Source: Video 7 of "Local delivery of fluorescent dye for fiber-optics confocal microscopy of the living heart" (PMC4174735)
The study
The authors use a fiber-optics confocal microprobe on isolated, Langendorff-perfused rat hearts, arrested with a cold-type high-potassium/low-calcium Tyrode's solution, and compare two ways of delivering fluorescent dye: from a foam-agarose carrier on the probe tip, or through the perfusate.

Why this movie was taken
It belongs to a further experiment in which the perfusate carries a very large dextran (2 MDa) conjugated to fluorescein, 40 µg/mL. Earlier work indicates that dextrans above 40 kDa do not cross capillary endothelium in rat, so this label was chosen as a marker of the vessel space. The region is the right ventricular subepicardial myocardium. Single grey-scale panel; bright means fluorescein signal. The system records at 12 frames per second, field of view about 186 by 130 µm, about 26 µm below the surface; no clock is printed. The length of the blue scale bar is not stated for the movie. No carrier dye is used.

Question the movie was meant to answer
What is the shape and arrangement of the space labelled by the perfused large dextran in right ventricular muscle?

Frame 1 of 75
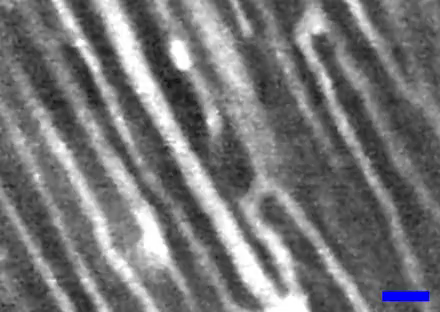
This is the capillary bed of the rat right ventricle, just beneath the epicardium, in a heart perfused through its coronary arteries and arrested with high-potassium, low-calcium solution so that the muscle does not beat. Cardiac myocytes work almost entirely aerobically, and capillaries run lengthwise between them, joined by branches and connector capillaries (described in rat heart, PMC5705208), keeping oxygen diffusion distances short. Small solutes leave across the endothelium; the 2 MDa fluorescein-dextran should be too large to do so, so its signal should report the vessel lumen. The experiment tests what shape that labelled space takes.

The vessels are already filled: dextran marks near-parallel channels, many roughly 5 µm wide judging from the field size, which fits capillaries. The dark bands between them are probably myocytes, which exclude the dextran, and the channels follow their long axis. One channel divides into two around a narrow strip of muscle, and another pair joins in a hairpin-like turn. A wider, brighter channel, about 10 µm across, meets a neighbour at an intense junction and may be a small collecting venule or arteriole; a still frame cannot give flow direction. Channels that fade or stop probably leave the optical section.

The dark bands are the evidence for vascular confinement. The lack of cross-striping from T-tubules adds little: a similar fibre-optic system with this field size resolves about 1.4 µm through a 7 µm section (PMC4725960), while T-tubules average 0.2–0.4 µm across in mouse and rabbit (PMC5529290).

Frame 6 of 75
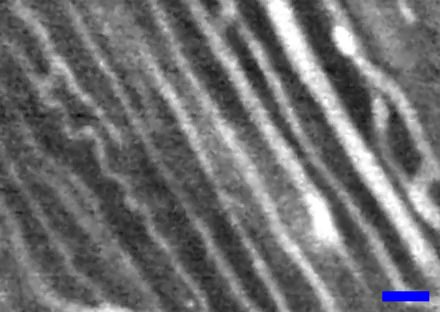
The heart shows no sign of contracting; the probe is sliding across the muscle, so we are surveying more of the same capillary bed. Over about 0.4 s the recognisable vessels move together, roughly 70 µm across the fibre direction and fastest at the end, with little change in calibre or spacing, whereas a contraction would be expected to shorten the tissue.

The optical section also seems to have tilted or changed depth slightly. The hazy broad band has mostly gone, and the capillary with the bright swelling, which had appeared to stop, now splits and rejoins around a dark strip about 10 µm wide, probably muscle. This supports the idea that blind ends are vessels leaving the section, and suggests the haze was not the trunk feeding that branch point.

In the newly viewed tissue, a thin capillary zigzags beside a neighbour that is itself kinked, and a short link seems to join the two. They may be stepping around myocyte ends. The lengthwise capillaries just beyond stay straight, and scan distortion should have bent those too.

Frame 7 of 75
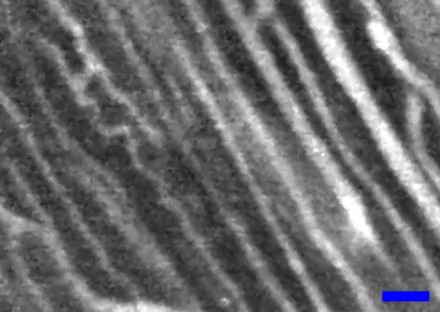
The capillary bed is still passing under the probe, with no sign of contraction: the vessels shift together by about 15 µm in one frame, keeping much the same calibre and spacing.

The network looks more cross-linked. The short link between the zigzag capillary and its kinked neighbour is clearer, and the steps travel with the tissue, which supports real vessel geometry. Such links probably let perfusate pass between parallel capillaries, although flow cannot be seen here.

At the newly exposed edge, an oblique branch joins a lengthwise vessel, which curves toward a brighter band running across the myocytes. This may be a feeding arteriole or collecting venule; calibre alone cannot decide.

A previously continuous capillary between the zigzag vessel and the brighter channels now has a faint gap, probably from a small depth change rather than sudden closure.

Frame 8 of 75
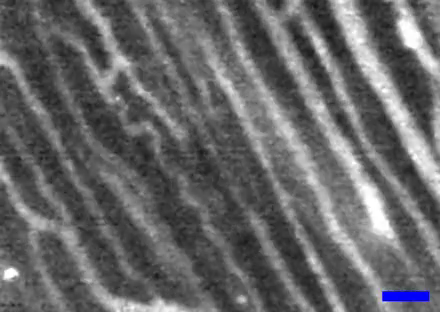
The capillary bed keeps passing under the probe, now more slowly. The vessels move together by about 12 µm at the top of the view and nearer 7 µm at the bottom, where the line scan may be catching the probe slowing. Calibre and spacing barely change, so the muscle still appears arrested.

The newly exposed tissue clarifies the oblique branch. It comes from another lengthwise capillary, which divides: one limb continues between the myocytes, while the other crosses to the neighbouring capillary that curves into the bright transverse band. This is another cross-connection, probably offering perfusate alternative routes, although flow direction remains unknown.

A compact bright spot about 6 µm across also enters beside this network. It could be a capillary crossing the optical section end-on or a dextran-rich aggregate or cell. A smaller spot near the transverse band travels with the tissue, so that one is not visibly being carried along by flow.

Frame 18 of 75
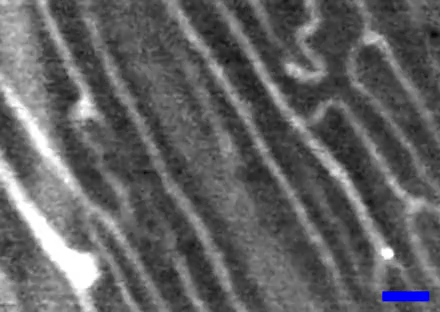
The arrested right ventricle shows more of its capillary network as the tissue slides about 155 µm beneath the probe in roughly 0.8 s: slowly for three frames, then about 40 µm in one frame, then steadily onward. Neighbouring vessels keep their calibre and spacing, so contraction is still unlikely.

Capillaries here mix straight runs with loops. One vessel forks into two parallel limbs around a rounded strip of muscle, and another coils into a hook that probably leaves the section at its tip. A straight capillary gives off an arching branch that reaches the cross-connection noted earlier, extending the possible alternative routes for perfusate.

The compact spot lies at a fork of this straight capillary and stays there as the tissue moves. That favours a vessel turning through depth or material lodged in the lumen over something carried by flow.

Newly revealed larger vessels carry intense dextran signal: one divides into two capillaries, the other swells to about 15 µm before narrowing. They are probably venules or arterioles. Diffuse haze lies near them, and a broader grey band, roughly 25–30 µm wide, runs between two lengthwise capillaries. Both may be out-of-focus vessels, though leakage cannot be excluded.

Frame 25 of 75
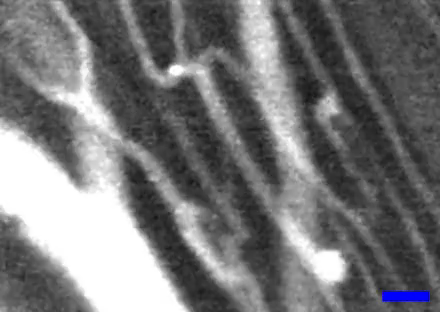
The survey has reached the larger vessels this capillary bed connects with. The muscle, still showing no contraction, slides about 105 µm under the probe in roughly 0.6 s, slowing, speeding up and slowing again. It reveals a lumen about 35 µm wide, filled with intense dextran signal, and a broad, fainter branch merges with it. Nearby capillaries converge toward that branch, although they may only cross over it. This layout suggests a collecting venule or small vein, but without visible flow or wall structure an arteriole cannot be excluded.

The two bright channels I called larger vessels are actually limbs of one hairpin, mostly near capillary calibre and linked to further cross-connections. One limb brightens where it overlies a hazy band, which now resolves as a vessel 10–15 µm wide running obliquely. That makes an out-of-focus vessel more likely than leakage as the source of this haze.

The swelling, about 13 µm across, stays fixed to its vessel, perhaps marking a turn through depth or a junction.

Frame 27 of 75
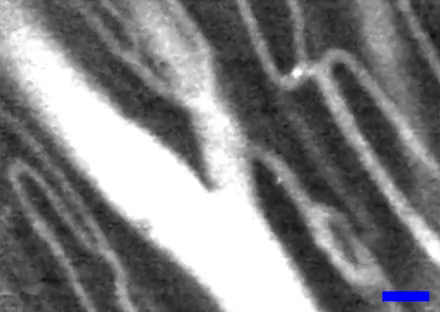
The heart remains still while the probe crosses this drainage-like junction, with vessels moving together about 50 µm in two frames and faster in the second. The large lumen widens from roughly 20 µm to 36 µm as it approaches and passes the merger. The branch meets it at an acute angle, and capillaries now appear to enter the branch rather than merely cross it. This strengthens the venule reading, since converging tributaries would need a wider outlet, but flow is still unseen.

The section has probably shifted in depth: the branch now carries stronger signal, while one broad bright limb of the hairpin I described last time has faded to haze. The arching capillary beside it is now clearly continuous, so part of that limb's apparent width was probably overlapping vessels.

Beyond the large vessel, another capillary hairpin appears. The muscle strips bordering the dextran-filled lumen stay dark, arguing against gross leakage. A small bump on the lumen edge travels with the tissue, perhaps a branch stump.

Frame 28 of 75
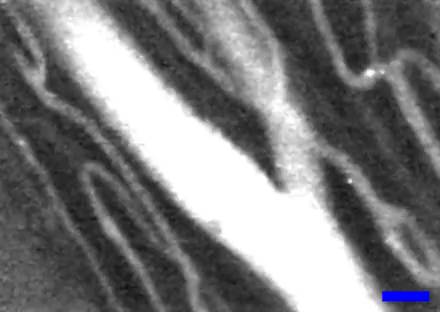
The capillary bed lies close against the large vessel on both sides. The arrested tissue slides about 30 µm in one frame, with the junction, hairpin and edge bump moving together and no sign of contraction. On the newly exposed flank, two capillaries join in a narrow fork, and their common stem follows the large lumen a few micrometres away without entering it in this section. The far limb of the hairpin converges on this stem and may join it, though it fades just before the contact. A thinner capillary runs roughly parallel beyond.

In other tissues, arterioles are often flanked by a capillary-poor zone, so this close spacing modestly favours a venule, but flow and wall remain unseen.

The large lumen's edges blur upstream of the merger as drawn by its narrowing, probably because the vessel climbs or dips out of the section. The muscle strips beside it stay dark, so the dextran still shows no gross leak; a diffuse haze beyond the thin capillary is probably out-of-focus vessels.

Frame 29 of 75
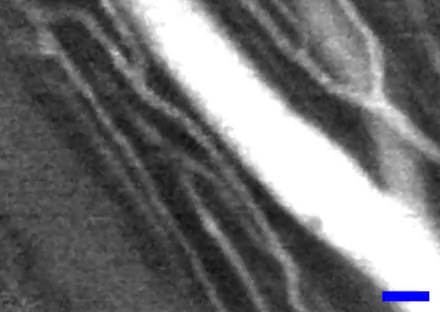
The capillary bed beside the large vessel is still sliding past the probe, about 42 µm in this frame, with its vessels moving together and no sign of contraction. The section has changed depth, because the side branch dims while the capillaries over it sharpen. Two of these now join in a clear Y, and their stem continues across the branch into the capillary on its far side. My earlier reading that they enter the branch is therefore weakened: they may simply cross over it, so the venule interpretation loses some support.

On the opposite flank, the outer limb of the fork arches over to the thin capillary, another loop between lengthwise vessels. The nearby hairpin's bend has faded, and a faint vessel now approaches it, so it may be a branch point.

Beyond, a broad haze lacks resolved capillaries. It is probably an out-of-focus larger vessel, though extravascular dextran there cannot be excluded; muscle bordering the large lumen stays dark.

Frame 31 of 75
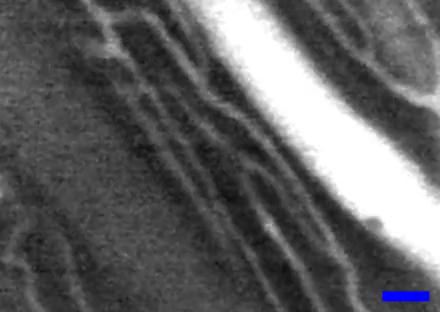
The arrested muscle keeps sliding beneath the probe, about 25 µm in roughly 0.17 s and faster in the second half, revealing that the broad haze has a far border. A darker strip flanks it, and beyond lie newly exposed capillaries, one of them forked. A band about 45 µm across, running roughly parallel to the large lumen, looks more like an out-of-focus vessel than dextran spreading through the interstitium, though leakage is not excluded.

The optical plane has shifted too. The faint line beside the thin capillary is now a distinct second capillary, and the two converge or cross before a single line continues between the myocytes. The nearby hairpin's bend is clear again, so its earlier fading was optical; whether the faint approaching vessel joins it remains unresolved.

The large lumen looks slightly narrower with softer edges. Constriction this fast is unlikely; the section is probably cutting nearer its margin. The muscle strips alongside stay dark.

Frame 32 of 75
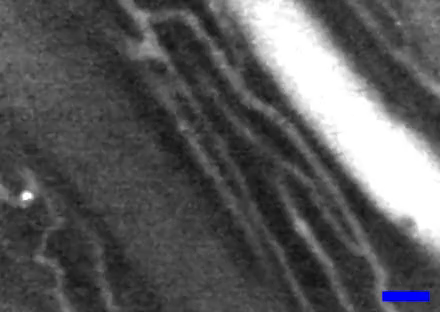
The capillary bed's connections become clearer here, while the heart stays arrested: vessels slide together about 12–18 µm in one frame, least at the bottom of the view. The hairpin beside the large vessel is now a working part of the network's layout. Its far limb meets the common stem that follows the large lumen, settling the contact I had left open, and the faint approaching capillary now appears continuous with its bend. Together they form a narrow mesh around strips of muscle, probably giving perfusate alternative routes, although flow is unseen.

The paired thin capillaries now stay separate for longer, and one fades alongside the other, so the convergence I described may be only a close pass through depth.

Beyond the broad haze, a capillary takes sharp lateral steps between myocytes. A spot about 5 µm across beside it, just visible at the edge before, moves with the tissue, suggesting an end-on vessel turn or trapped dextran rather than drifting material. The haze keeps its dark flanks, still favouring a blurred vessel over leakage.

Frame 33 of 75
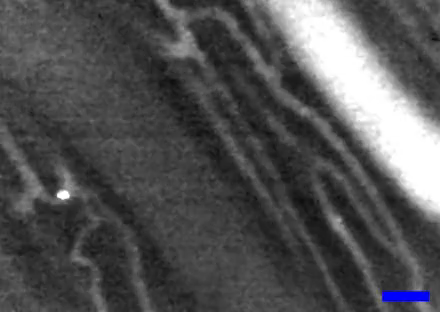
The capillary bed beyond the broad haze proves to be branched, like the rest of this arrested muscle. The vessels slide together by about 15 µm in one frame, with no sign of contraction. The stepped capillary and its neighbour now meet in an arch, so they look like two limbs of a fork around a strip of muscle. Their shared stem leads toward the compact spot, where a short stub and a thin link from a newly exposed, wider vessel also converge. That vessel may feed or drain this group, but flow is unseen. The spot stays at this meeting point, which favours a vessel turning through depth or dextran-rich material lodged there over drifting material.

A slight depth change probably explains the large lumen's softer edges and the dimmer capillaries on its far side. The faint capillary approaching the hairpin bend now fades just short of it, so the continuity I described last time is less certain. The paired thin capillaries again pass close together, with fusion unresolved.

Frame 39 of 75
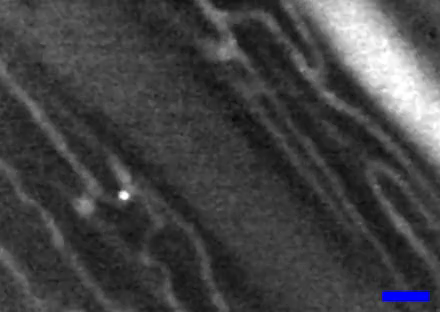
The muscle still shows no convincing contraction. Its sideways slide nearly stalls, reverses by about 13 µm, returns, then jumps about 24 µm in the last frame, carrying vessels and compact spot along. Displacement grows from top to bottom of the view, as line-by-line scanning of moving tissue would produce, so the vessels' changing slant is not shortening.

The newly exposed tissue holds more lengthwise capillaries with the usual dark myocyte strips between. The "wider vessel" I thought might feed or drain the forked group now looks like an ordinary straight capillary about 5 µm wide, ending beside the spot at a rounded, fainter swelling. The spot keeps its place there despite the back-and-forth motion, again favouring a vessel turn or lodged material.

A depth change probably dims the large lumen and brings back the inner limb of the narrow fork beside it. The paired thin capillaries again narrow to one line, though fusion remains unproven. The broad haze keeps its dark flanks.

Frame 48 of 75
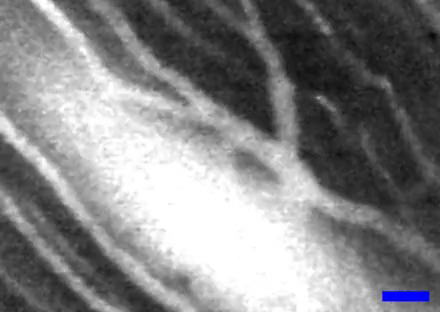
The arrested muscle's capillary bed leads here to a second large vessel and a cluster of branches beside it. The tissue slides about 240 µm in 0.75 s, half of it in the first two frames, slows to a near stall, then jumps again; vessels keep their calibre, so contraction remains unlikely.

The new vessel carries a dextran-filled band roughly 55–70 µm across. Its blurred borders, with sharp smaller vessels alongside, suggest a vein or artery centred outside the focal plane. A branch about 9 µm wide joins a neighbouring trunk, and two lengthwise vessels converge on it. The trunk also forms a loop around a dark island, and one limb fades into the broad signal. This resembles tributaries collecting toward a vein, but the limb may merely overlie it, and flow is unseen.

Between the large vessels, the capillaries reaching the compact spot and the fainter swelling beside it briefly appear as two limbs of one fork. Other capillaries form H-shaped links and sharp steps. One rounded swelling continues into such a link, supporting a turn or junction rather than trapped material there. Muscle on both flanks stays dark, arguing against gross leakage.

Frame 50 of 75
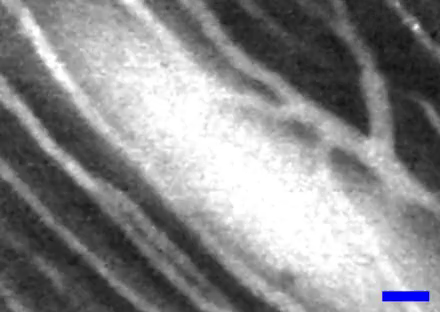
The small vessels beside the large one appear linked into a ladder-like mesh, an arrangement that could pool perfusate from several capillaries or distribute it to them. The arrested tissue slides about 9 µm and then 31 µm with vessel calibres nearly unchanged. The trunk now borders two clear dark windows, probably muscle or connective tissue, separated by a short bridge that fades into the broad dextran signal. This revises my single loop around one island and modestly favours tributaries of a vein, although the mesh may only overlie the large vessel.

On the opposite flank, the faint line beside a capillary now joins it, forming a fork around a narrow strip that is probably muscle.

The brightest part of the large lumen keeps nearly in step with the surrounding vessels across its own axis but slips back along it. A smooth, partly saturated tube carries no landmark along its length, so this cannot be read as dextran flowing. Muscle beside the lumen stays dark, again arguing against gross leakage.

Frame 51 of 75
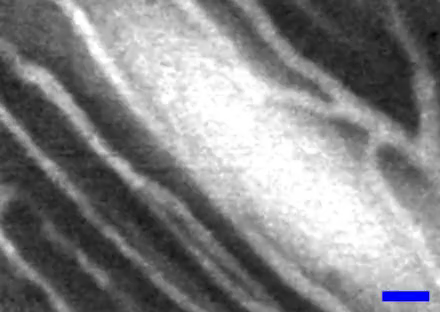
The mesh beside the large vessel now looks more like small vessels crossing its surface. The short bridge between the two dark windows no longer fades into the broad dextran signal. It appears to continue as a distinct strand along the inner edge of the second window, following the large vessel's margin. This weakens my reading of tributaries, since a vessel that runs on along the margin need not drain into it here.

The arrested tissue slides about 20 µm in this frame with calibres steady. The brightest core of the large lumen again keeps pace across its axis but not along it, as expected for a featureless tube passing through a limited field, so it still reports nothing about flow.

On the opposite flank, the fork's limbs separate more clearly, and their stem reveals a modest widening upstream of the split as drawn, perhaps a bend or joining branch. Diffuse haze enters beyond it, probably an out-of-focus vessel, though leakage is not excluded; most intervening muscle stays dark.

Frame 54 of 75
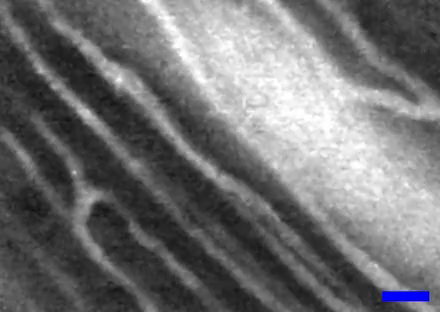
The capillary bed beside the large vessel shows another branching node while the muscle stays arrested; vessels slide together about 35 µm in 0.25 s, fastest at the end, with calibres nearly unchanged. Two lengthwise capillaries converge on a short stem. One limb continues between the myocytes, and a fainter arch reaches what had looked like an isolated capillary fragment, now part of the network. Such a node probably lets perfusate redistribute among parallel capillaries, though flow is unseen.

Across the large vessel, the strand along its margin can now be followed to the neighbouring trunk, enclosing a dark strip. This further favours small vessels skirting or overlying the large one over tributaries entering it here.

The large lumen saturates less, but its dextran signal falls by only about 5–7%, and the surrounding tissue dims by a similar amount. A small overall change in signal, together with part of the lumen leaving view, explains this without washout. The widening on the fork's stem moves with the tissue, but no joining branch is resolved. The haze between that stem and the large vessel persists, its source undecided.

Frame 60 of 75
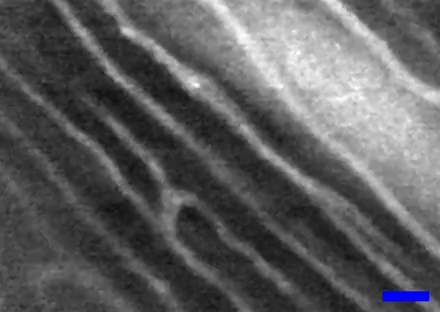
Small vessels run closely along both flanks of the large vessel, fitting the view that they skirt or overlie it. The arrested tissue creeps only about 4–5 µm over about 0.4 s, then slides about 25–30 µm in the final frame, and the section apparently changes depth. The large lumen's dextran dims by roughly 10–15% in that same frame while its bordering vessels sharpen, so washout is unlikely. The bright strand on the near flank and the line along its lower border now read as one continuous capillary, and I should no longer treat that border as simply the vessel's edge.

The haze beyond this capillary appears continuous with the broad signal beneath it, making an out-of-focus part of the large vessel or a branch likelier than leakage.

Among the myocytes, one capillary converging on the branching node can be followed much farther, while the other fades, probably leaving the section. More lengthwise capillaries appear beyond them, with mostly dark muscle between. The widening on the fork's stem keeps its place, without visible flow.

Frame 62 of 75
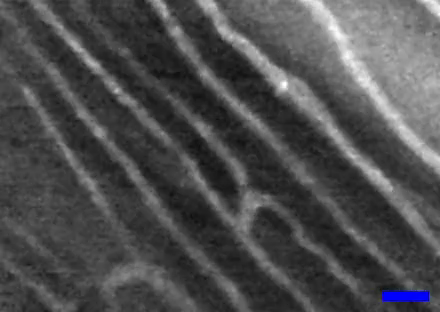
The capillary bed near the large vessel shows more of its continuity as the arrested muscle slides about 25–30 µm in one frame, then slows to about 6 µm in the next, with calibres nearly unchanged. The large lumen's dextran signal dims further while the capillary along its near flank stands out as a distinct tube with faint signal on both sides. This supports a capillary overlying a wider, out-of-focus lumen, and makes leakage a less likely source of that haze.

Among the myocytes, the capillary I thought was leaving the section before the node can now be followed farther upstream as drawn, so its fading was optical rather than a blind end. Beyond it, a hairpin-like arch sharpens, and a thin capillary fades as it approaches; whether they join is unresolved. The diffuse grey between vessels there is probably out-of-focus signal, though extravascular dextran cannot be excluded.

The bright spot on the fork's stem stays at the widening, favouring a turn, overlap or lodged material over flow.

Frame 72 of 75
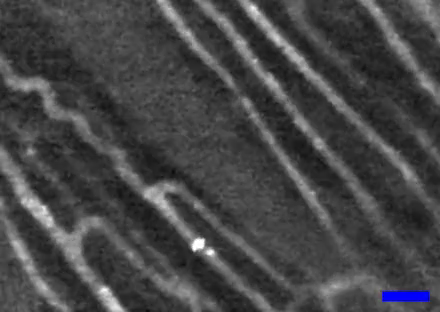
The capillary bed beyond the large vessel keeps its mix of straight runs, forks and steps as the arrested muscle slides about 90 µm in 0.8 s, mostly in the first 0.25 s, then nearly stops. Two newly exposed capillaries each fork around a narrow strip, probably muscle. One fork's limbs converge toward the hairpin-like arch seen earlier, which probably links them into the wider network.

Upstream of this fork as drawn, its stem takes sharp lateral steps that hold as the tissue slows, arguing against scan distortion. A pair of intense dextran spots keeps its distance from the fork, favouring lodged aggregates or a sharp turn over material in flow.

A capillary that fed the earlier node develops a gap while its neighbours hold steady, so a depth change is likelier than closure. The diffuse grey now forms a band about 30 µm wide beside a dark strip, favouring a deeper vessel, though leakage is not excluded.

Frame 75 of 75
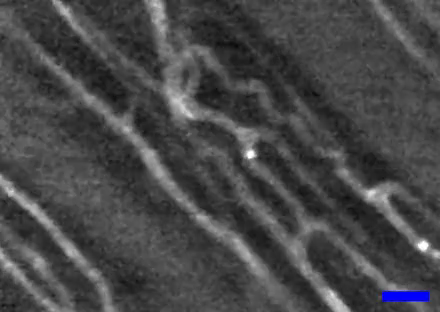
The capillary bed now shows the node behind both forks seen last time. The arrested muscle slides about 95 µm in 0.25 s, mostly in the middle step, with vessels keeping their spacing. A short vessel running oblique to the myocytes widens to about 10 µm and branches: an arch leads into the stepped capillary, while another limb divides between the muscle strips. It could be a terminal arteriole or a collecting venule; flow is unseen. A small ring around a dark island beside it may be a true loop or vessels overlapping in depth.

The second fork's arch also receives a thin capillary, previously a faint line below a dim spot. That spot and line strengthen as the stepped segment dims, so the depth has probably changed. The brightest spot keeps its place on the first fork's limb, again favouring lodged material or a turn.

A second broad haze appears beyond the node. Recurring haze makes a single deeper vessel less sufficient, and extravascular dextran or other background remains possible.

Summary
Coronary vessels deliver perfusate to right ventricular myocytes through lengthwise capillaries joined by forks, loops and cross-links, which keep diffusion distances short. This heart is arrested, and the movie shows no convincing contraction. Its main change over about 6.2 s is tissue sliding beneath the probe, a little over 1 mm in total and almost all one way, with small depth shifts. A given vessel therefore stays in view for only about a second.

At 0 s, dextran already fills near-parallel capillaries, many about 5 µm wide, between dark bands that are probably myocytes. By 2.0 s the survey reaches a lumen about 35 µm wide, which a broad branch joins. Capillaries line both its flanks by 2.2–2.6 s. A second large vessel, its blurred signal about 55–70 µm across, enters from about 3.3 s and fills much of the view by 3.9 s. Small vessels beside it first looked like tributaries, but by 4.2–5.1 s they mostly seemed to skirt or overlie it. From 5.1 to 6.2 s more forks and stepped capillaries appear, ending at a branching node.

Flow, filling and washout were not seen, so arterioles and venules cannot be separated.

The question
The dextran-labelled space is a branching network of tubes: long capillaries following the myocyte axis, linked by forks, hairpins and short cross-connections, with larger vessels among them. The movie answers the question clearly for shape and arrangement in the optical section. Frames 1, 32 and 75 show the capillary pattern; frames 25 and 51 show large vessels beside it.

It answers only partly whether the label is purely vascular. Most muscle strips stay dark, even beside large lumens. The absence of T-tubule striping adds little, because a similar probe with this field size resolves about 1.4 µm through a 7 µm section (PMC4725960). The broad haze (frames 18, 32 and 75) could include extravascular dextran, although vessels just outside such a section would blur in the same way. No independent endothelial marker is shown, and no region is watched long enough to exclude slow leakage. Connections through depth also remain uncertain.

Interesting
First, compact dextran spots sit at forks, turns or along capillaries (frames 25, 32 and 75) and move with the tissue. They could be vessels turning through depth, lodged aggregates or cells that took up dextran. I am confident they do not drift visibly, but not what they are. Z-stacks of the stationary heart, filtered dextran and leukocyte or macrophage labels would separate these options.

Second, capillaries run close beside both large vessels (frames 32 and 51). In the retina, capillary-free zones are wider around arterioles than venules (PMC8329222), so these may be veins or venules. My confidence is low: the rule comes from another tissue, and vessels at different depths can look adjacent. Smooth-muscle staining and timed dye arrival would test it.

Third, some capillaries take sharp sideways steps (frames 32 and 75), perhaps around myocyte ends or branches. The steps are probably real, since they persist as the tissue moves or slows, but the cause is a guess. Co-labelling myocyte membranes and intercalated discs would show whether steps match cell ends.

